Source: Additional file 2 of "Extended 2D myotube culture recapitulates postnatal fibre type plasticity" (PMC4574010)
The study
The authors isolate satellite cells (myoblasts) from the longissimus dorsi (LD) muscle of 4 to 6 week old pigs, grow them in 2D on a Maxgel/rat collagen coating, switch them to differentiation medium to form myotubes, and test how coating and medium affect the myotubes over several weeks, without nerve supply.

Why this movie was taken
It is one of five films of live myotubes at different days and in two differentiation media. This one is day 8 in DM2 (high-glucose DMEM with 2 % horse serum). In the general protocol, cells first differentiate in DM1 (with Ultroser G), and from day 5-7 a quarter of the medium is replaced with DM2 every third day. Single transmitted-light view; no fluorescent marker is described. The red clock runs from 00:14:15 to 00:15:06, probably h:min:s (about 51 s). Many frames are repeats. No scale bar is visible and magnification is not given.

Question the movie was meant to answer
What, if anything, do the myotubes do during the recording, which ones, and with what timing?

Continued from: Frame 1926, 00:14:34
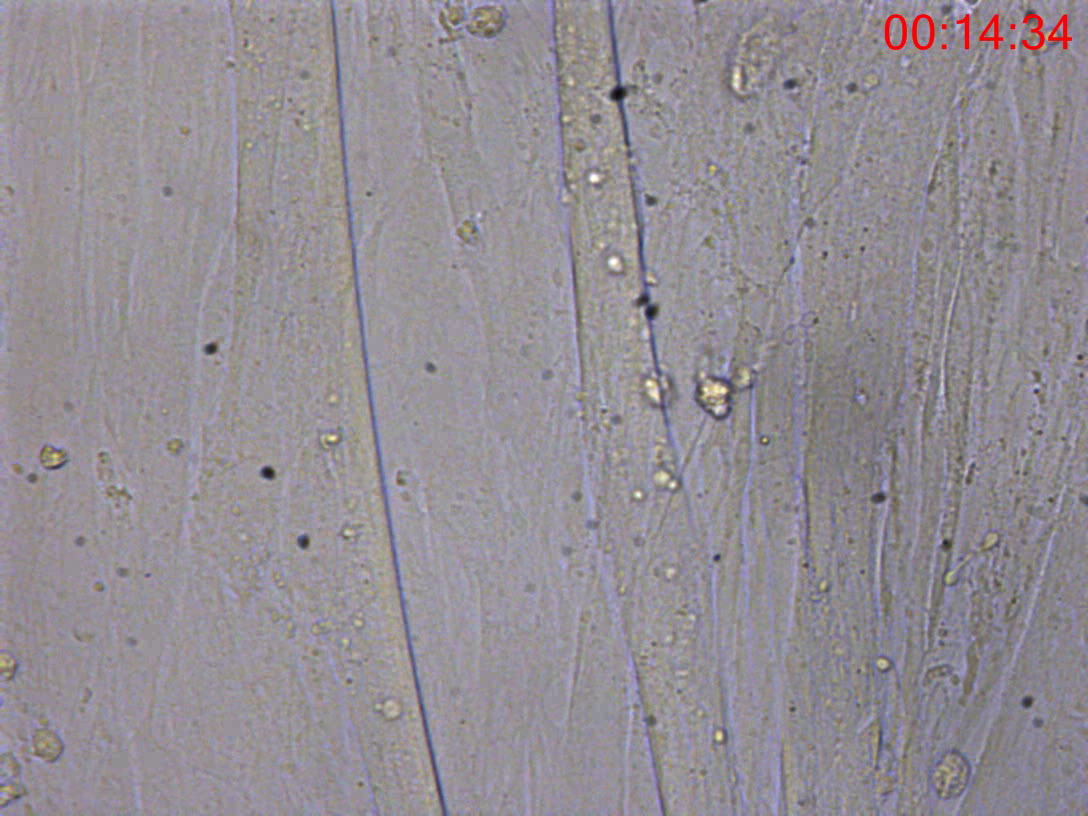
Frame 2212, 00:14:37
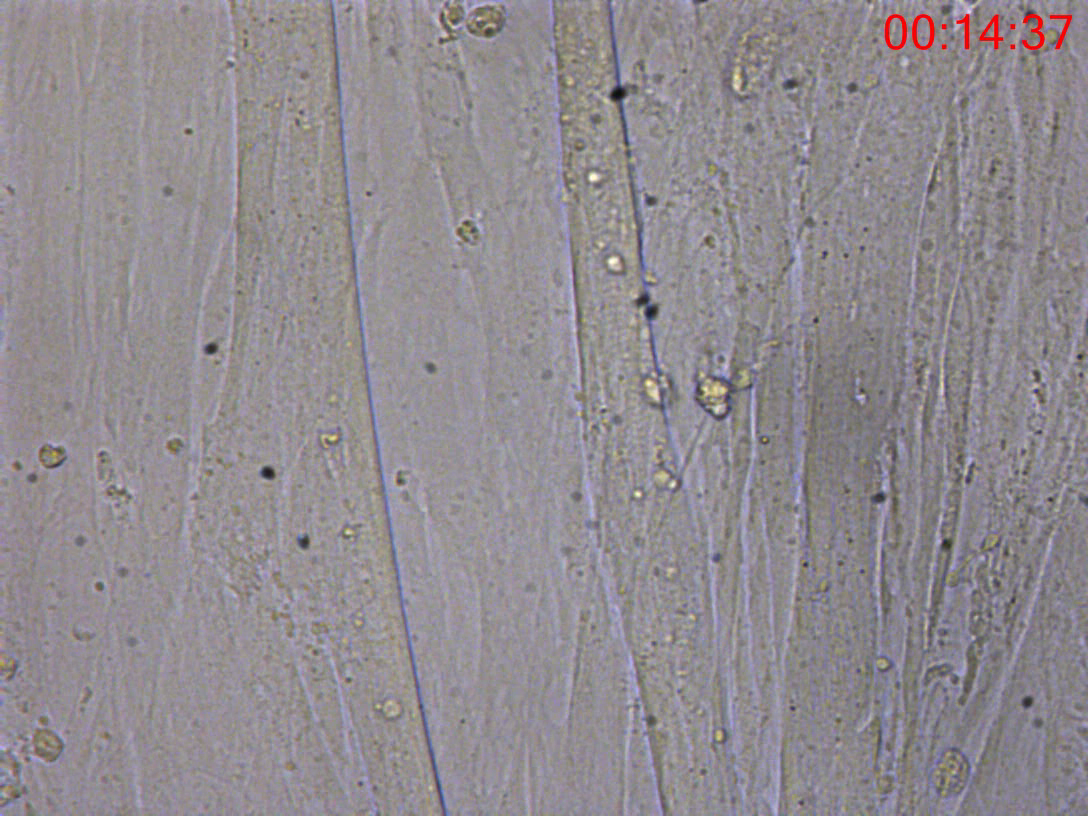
The cross-banded middle myotube goes on beating, with three more twitches, one early in each of 00:14:35, 00:14:36 and 00:14:37. The upper droplets slip down the tube and toward the dense sheet by the same distance as before, the edge body moves sideways with them, and all have returned by the end of this interval, while loose bodies hold still. The gaps are about 0.9 to 1.1 seconds.

The focus changes strongly during these beats, which hides the banding and brightens the droplets, but the shifts continue through it, so the contraction itself is unchanged. Steady size after more than twenty beats argues that calcium stores refill between twitches and that the energy supply for myosin and SERCA keeps up. The membrane probably drifts back to threshold after each repolarisation, although no voltage is recorded.

The broad granular tube shifts toward the middle tube with each beat, and the nearest strands of the dense sheet slide slightly in step, so the shared timing persists. Cross-banding is visible again in the middle tube as focus recovers.

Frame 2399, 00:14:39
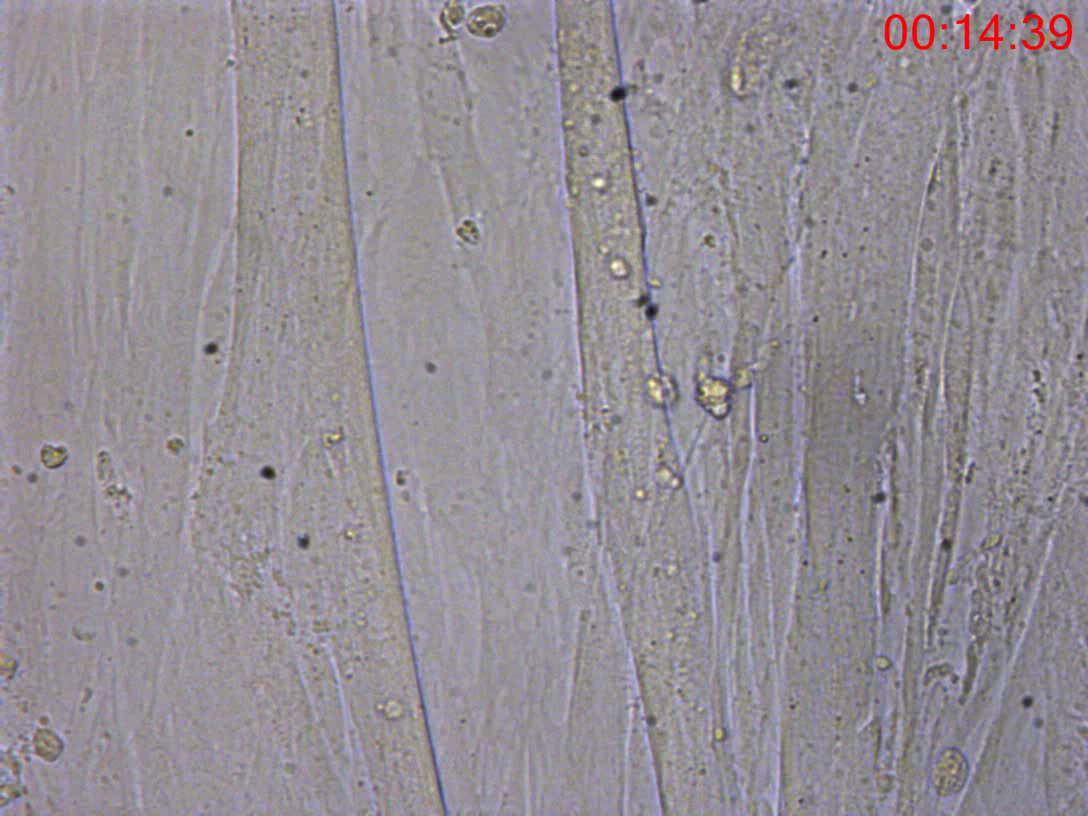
The cross-banded middle myotube continues its steady beating, with one twitch early in 00:14:38 and another at 00:14:39, just starting to relax. In the first, its upper droplets and attached edge body shift and are nearly back about a third of a second later; they then rest until the second twitch, about 1.1 seconds after the first.

Shortening is spread along the tube. The upper droplets slip down by progressively less toward the edge body, which moves mainly sideways, while the contents below it rise slightly, more so farther down. The upper stretch shortens by about 3% and the stretch below the edge body by only about 1%. Sarcomeres beyond the clearest banding are therefore probably pulling too, with the upper part stronger, softer or less firmly anchored.

The broad tube's contents again shift toward the middle tube while loose bodies between them hold still, strengthening the case for coupling, though not for its own contraction. The nearest strands of the dense sheet slide slightly up along their length, opposite to the middle tube's upper droplets but together with its lower part, so they may be attached to that part.

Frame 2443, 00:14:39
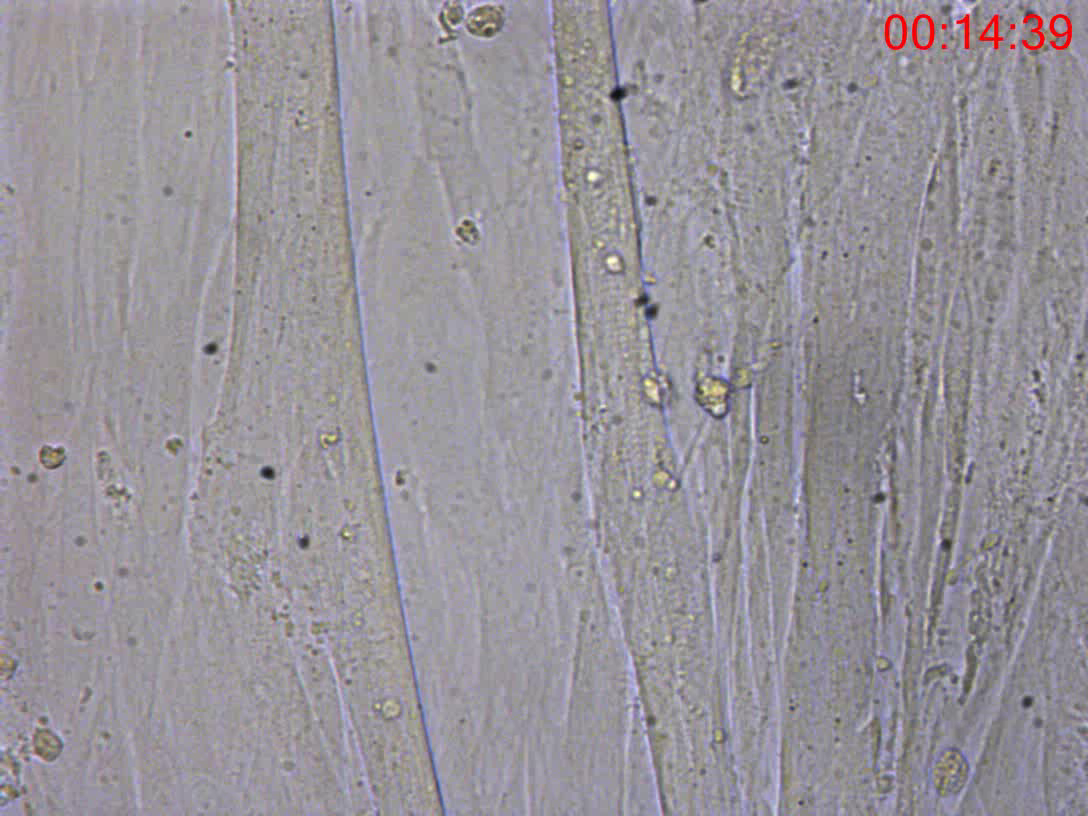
The cross-banded middle myotube relaxes from the twitch under way at the start. Over roughly a third of a second its upper droplets move back up the tube and away from the dense sheet, and the attached edge body returns sideways. The droplets just below barely move lengthwise. The return is gradual, and no new beat begins. As the earlier twitches also recovered fully, this beat probably let SERCA lower calcium enough for cross-bridges to detach, while the stretched matrix and the tube's elasticity restored its length.

Cross-banding is clearer around the edge body at the end. Relaxation may have brought the sarcomeres back into focus, but the sharpness alone says nothing about their length.

Granules in the broad tube drift back away from the middle tube with it, by about half as much, while loose bodies between them stay put. That again supports coupling, without showing whether the broad tube contracts. The nearest strands of the dense sheet slip back slightly in the same relaxation.

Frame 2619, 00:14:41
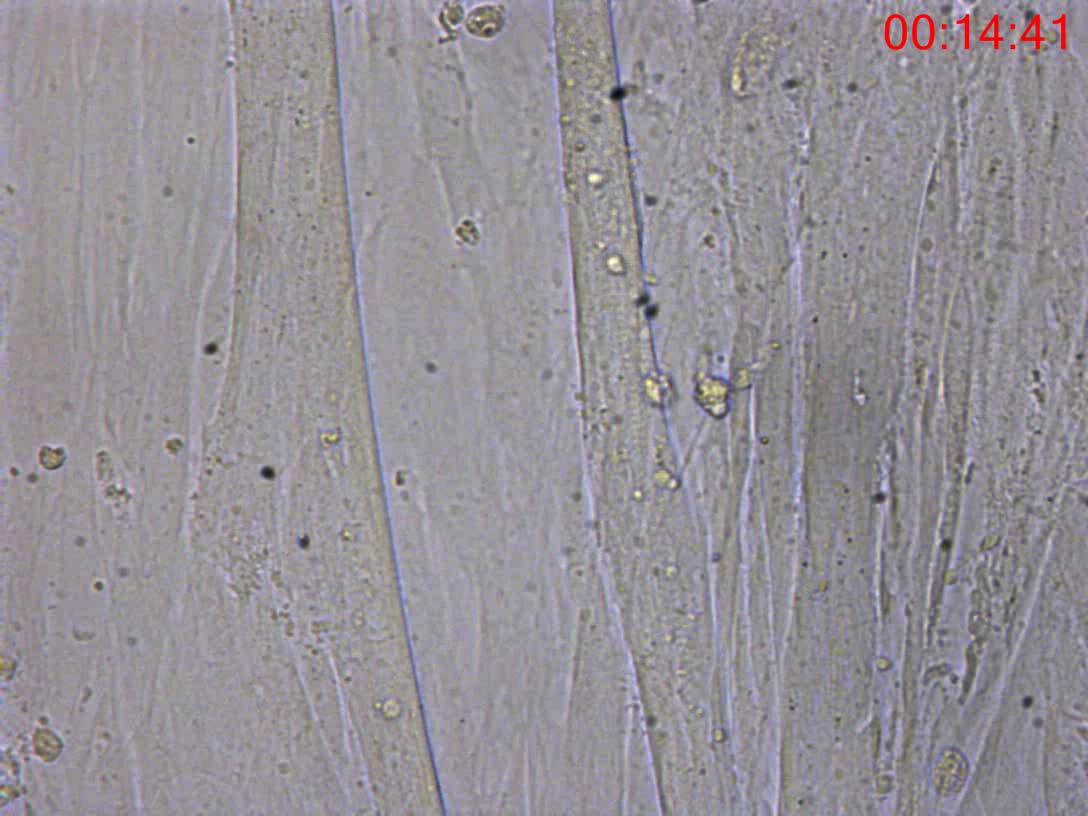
The cross-banded middle myotube keeps its beat, with one twitch within 00:14:40 and another about 1.1 seconds later, around 00:14:41. Both times its upper droplets slip down the tube and toward the dense sheet by the usual distance, while loose bodies beside the tube hold still. The first has returned about a third of a second later; the second is nearly relaxed at the end, so the small shift left there is the tail of a full beat, not a weaker one.

The pace stays close to one beat a second. That fits a membrane drifting repeatedly to threshold, with calcium probably cleared between beats. The fainter banding at the end could reflect movement or focus, so it says nothing about sarcomere length.

The broad tube shifts toward the middle tube in both beats, by about the same amount as the edge body, and the nearest strands of the dense sheet slide slightly with it.

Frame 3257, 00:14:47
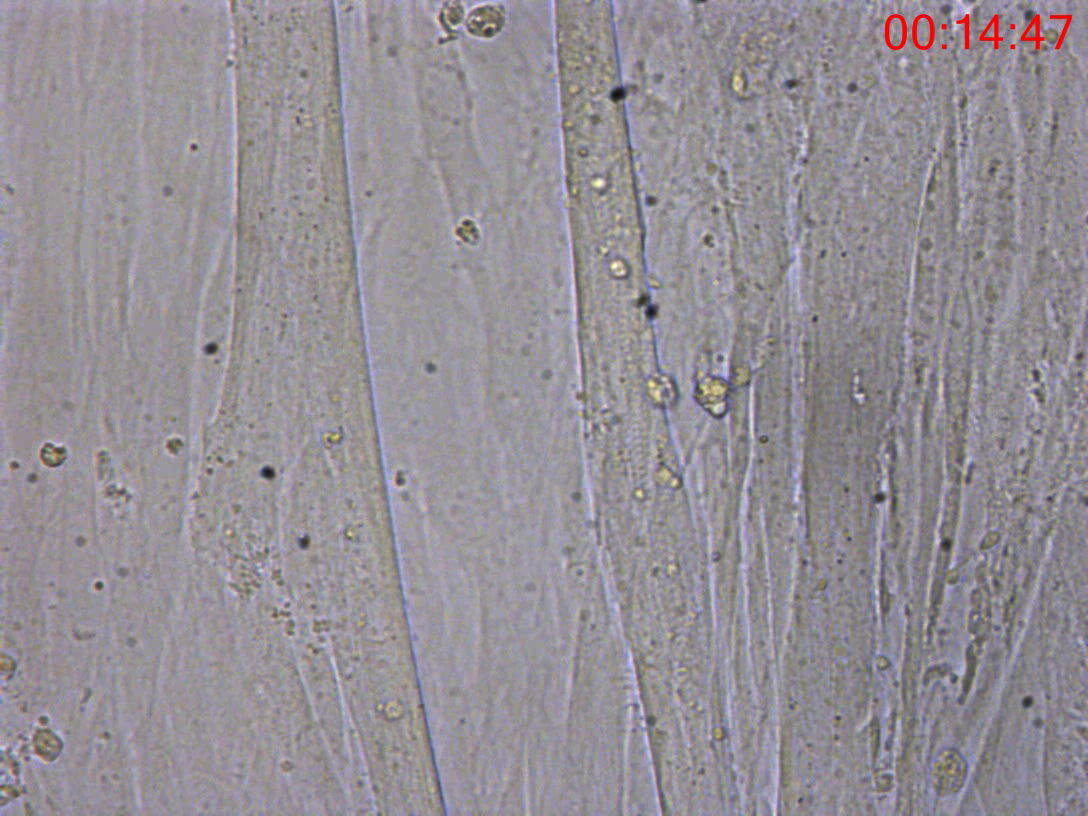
The cross-banded middle myotube beats six more times, 1.0 to 1.15 seconds apart, and is near the peak of the last of these twitches at 00:14:47. In each its upper droplets slip down the tube and toward the dense sheet and then return fully, so it is not holding tension. The droplets below the edge body barely move lengthwise, and loose bodies hold still, so the tube itself is pulling.

The gaps are more even than before and slightly longer, so the membrane probably takes a little longer to reach threshold. With full relaxation between beats, there is no sign of incomplete calcium clearance or of a slow change in resting length.

Granules in the broad tube shift toward the middle tube in every beat, by less than the droplets, and the upper ones move up while the middle tube's droplets move down. That favours a pull along the broad tube itself, perhaps from segments beyond the view, over sideways dragging by its neighbour. The nearest strands of the dense sheet slide slightly in step. The clearer banding is probably from refocusing.

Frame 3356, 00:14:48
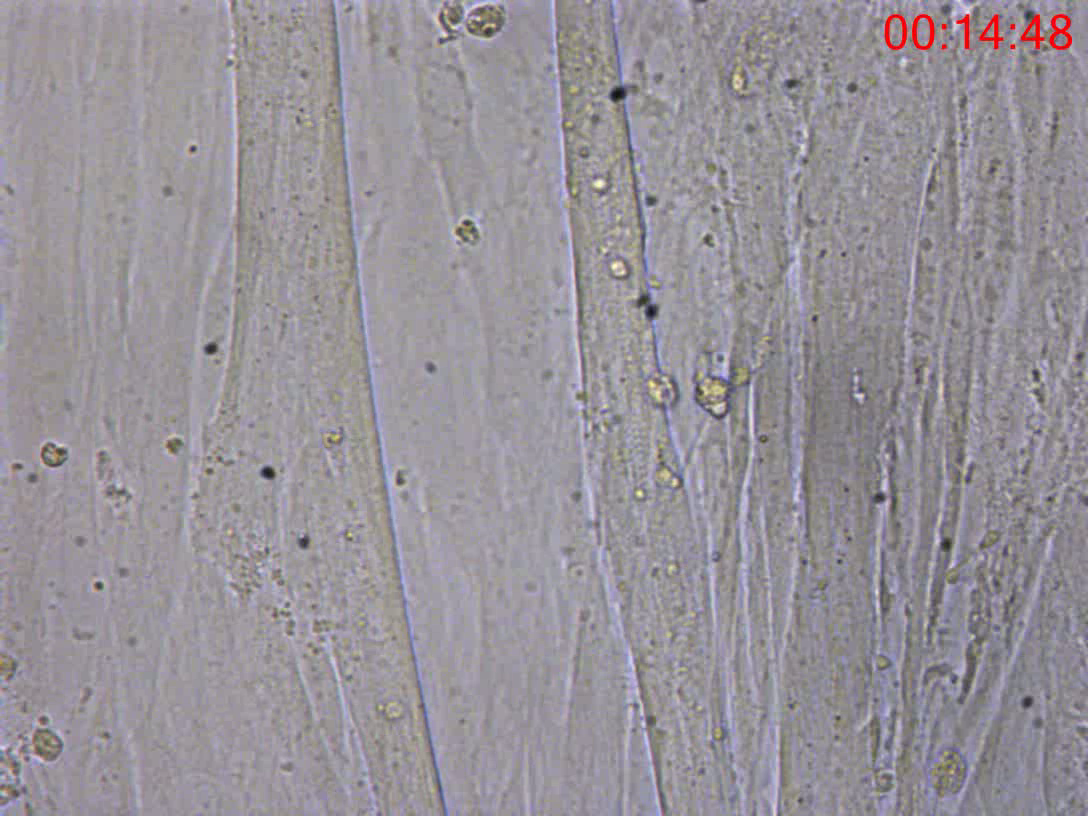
The cross-banded middle myotube relaxes and contracts again, about one second after its last beat. It starts shortened, and within about 0.2 seconds its upper droplets have moved most of the way back up the tube and away from the dense sheet, with the edge body following sideways. It then rests for roughly half a second before shortening again to almost exactly the starting position, while loose bodies hold still.

Full return with a rest between beats argues against incomplete calcium clearance: SERCA probably lowers calcium well before the membrane next reaches threshold. The repeated size again fits all-or-none action potentials.

The droplets below the edge body move mostly sideways and rise only slightly, so visible shortening is mostly in the upper part. The broad tube moves away from the middle tube as it relaxes and back toward it with the new beat, and the nearest strands of the dense sheet slide slightly in step, so the neighbours keep the same timing.

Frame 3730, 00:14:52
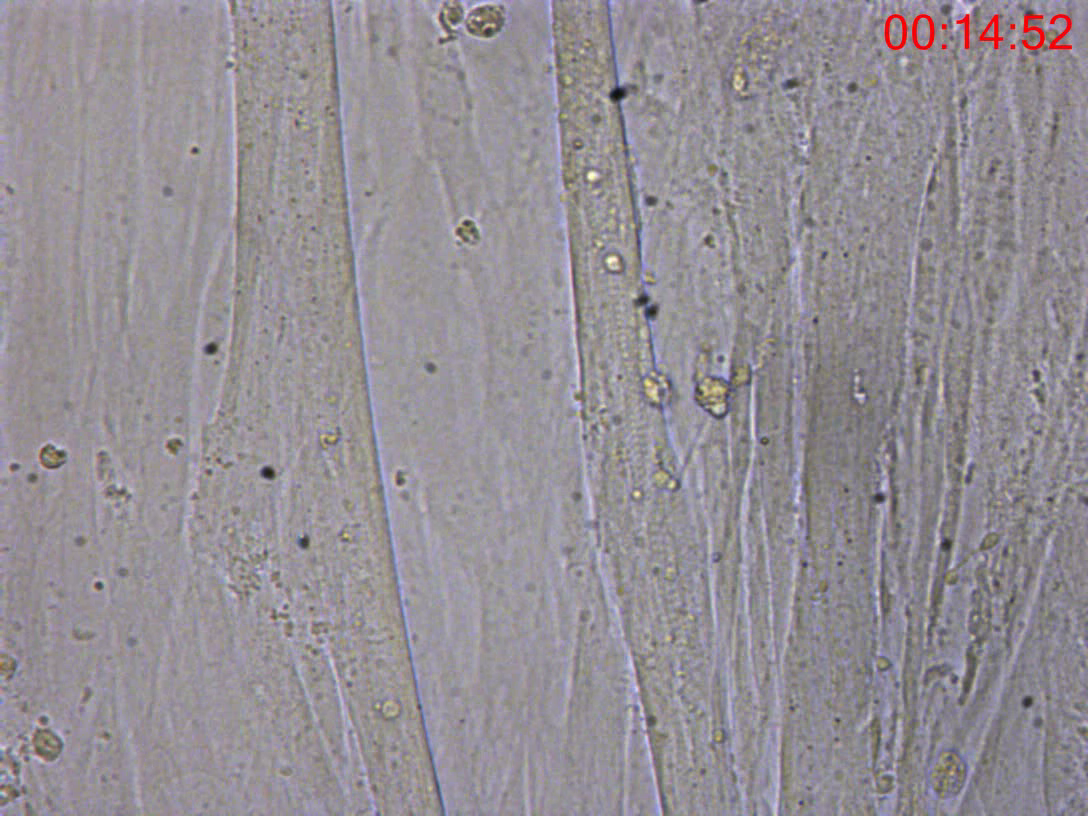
The cross-banded middle myotube is still firing separate twitches. It relaxes from the beat under way at 00:14:48, contracts again within 00:14:49, within 00:14:50 and within 00:14:51, and is relaxed at 00:14:52. Each time its upper droplets slip down the tube and toward the dense sheet by nearly the same distance, then return fully, while loose bodies hold still. The gaps run from about 0.9 to 1.1 seconds, so the rhythm is unbroken.

The tube has now beaten without a pause since the movie began. Steady twitch size suggests that calcium stores refill and that ATP production keeps pace with myosin and SERCA, with no visible fatigue.

Granules in the broad tube shift toward the middle tube in each beat, by about half as much or less, and back as it relaxes. That strengthens coupling again, though the visible part of the broad tube shows no clear shortening. The nearest strands of the dense sheet slide slightly in step.

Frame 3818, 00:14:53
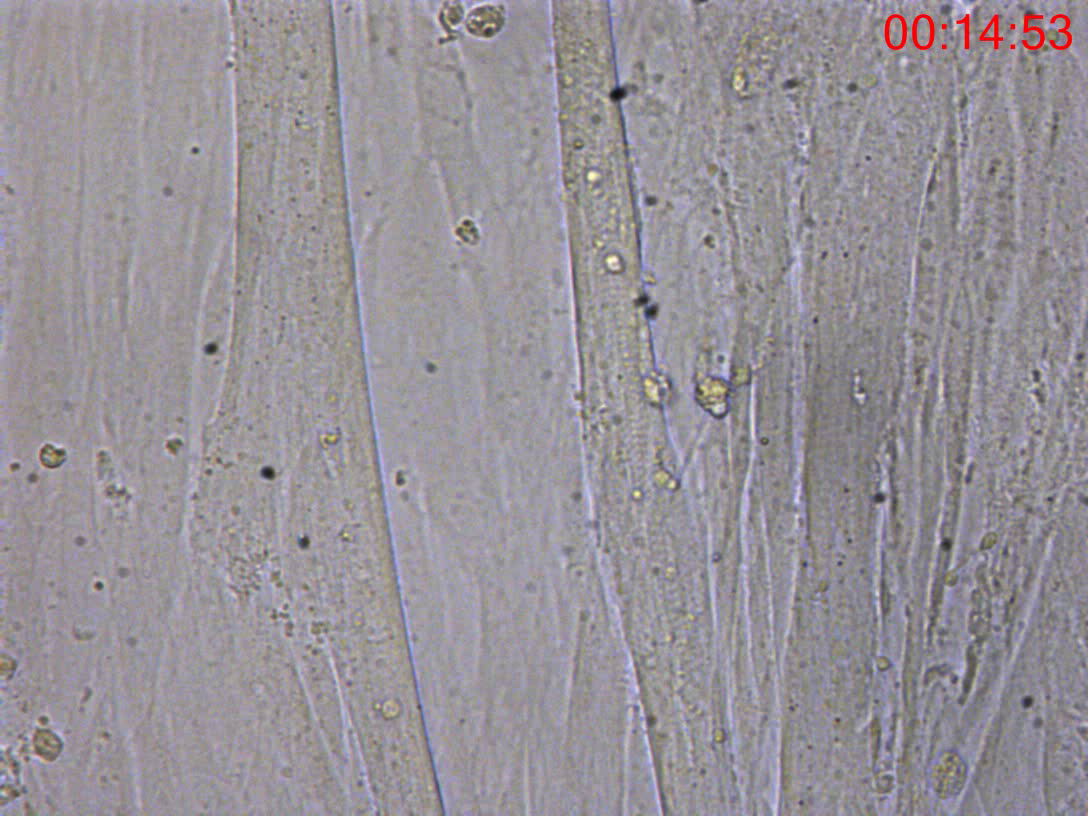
The cross-banded middle myotube fires once more, about 1.1 seconds after its last beat, keeping its pace. From rest, its upper droplets slip down the tube and toward the dense sheet within roughly 0.15 seconds. They are almost back about 0.3 seconds after first appearing shifted, and fully settled by 00:14:53, while loose bodies hold still. The attached edge body and the droplet below it move mainly sideways, so visible shortening is again concentrated in the upper part.

The onset is sudden and the return slower. That fits an abrupt calcium release, probably after an action potential, followed by slower SERCA uptake and cross-bridge detachment. The twitch's amplitude resembles earlier ones, with no sign of fatigue.

The broad tube's edge shifts toward the middle tube at the same time and returns with it, leaving its own contraction likely but unproven, and the nearest strands of the dense sheet slide slightly in step.

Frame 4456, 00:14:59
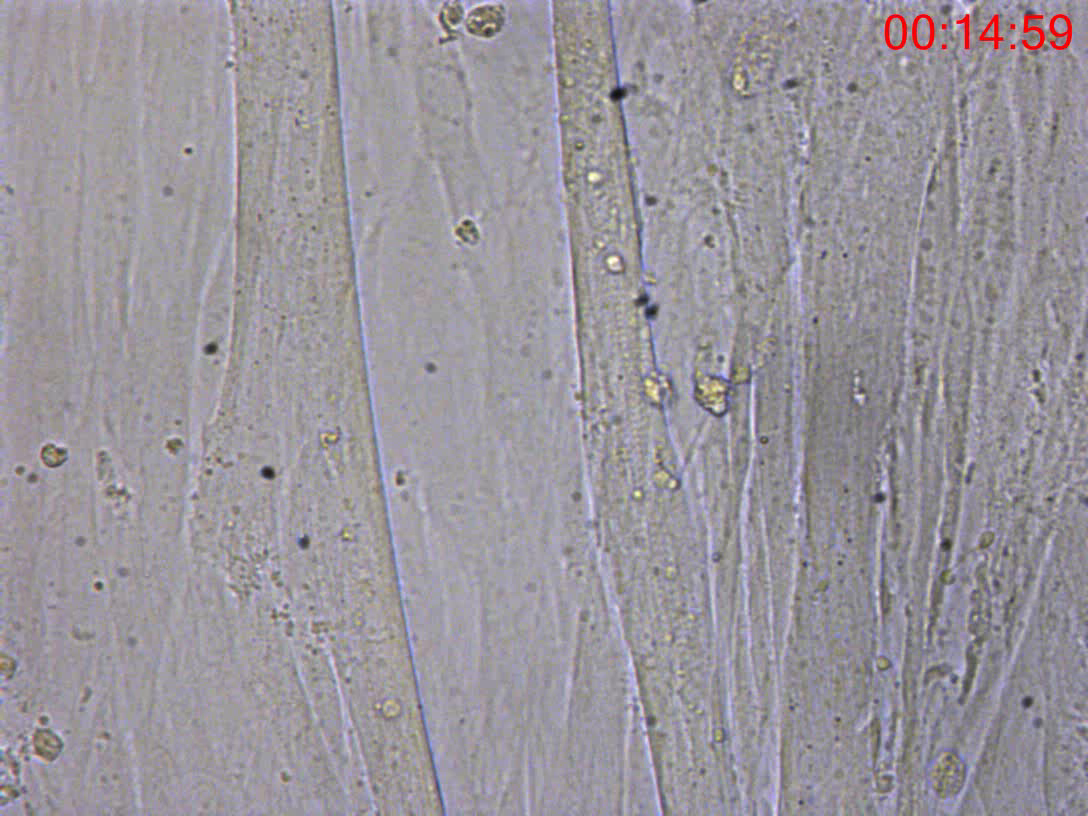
The cross-banded middle myotube beats six more times, 1.0 to 1.2 seconds apart, and is almost back at rest at 00:14:59. In each twitch its upper droplets slip down the tube and toward the dense sheet by the usual distance, the edge body moves sideways, and both return fully, while loose bodies hold still.

The gaps average about 1.1 seconds, slightly longer than near the start of the movie, while the size of each twitch is unchanged. A slower approach to threshold with an unchanged response would fit a small drift in membrane excitability, temperature or ion balance rather than failing calcium release or tired myofibrils, although none of these is measured. Cross-banding remains visible around and below the edge body, so its sarcomeres have stayed ordered through many twitches.

The broad tube moves toward the middle tube in every one of these beats, most in its lower-middle part, so that its outward bow flattens slightly. That is what a tube under lengthwise tension would do. The nearest strands of the dense sheet slide slightly in step.

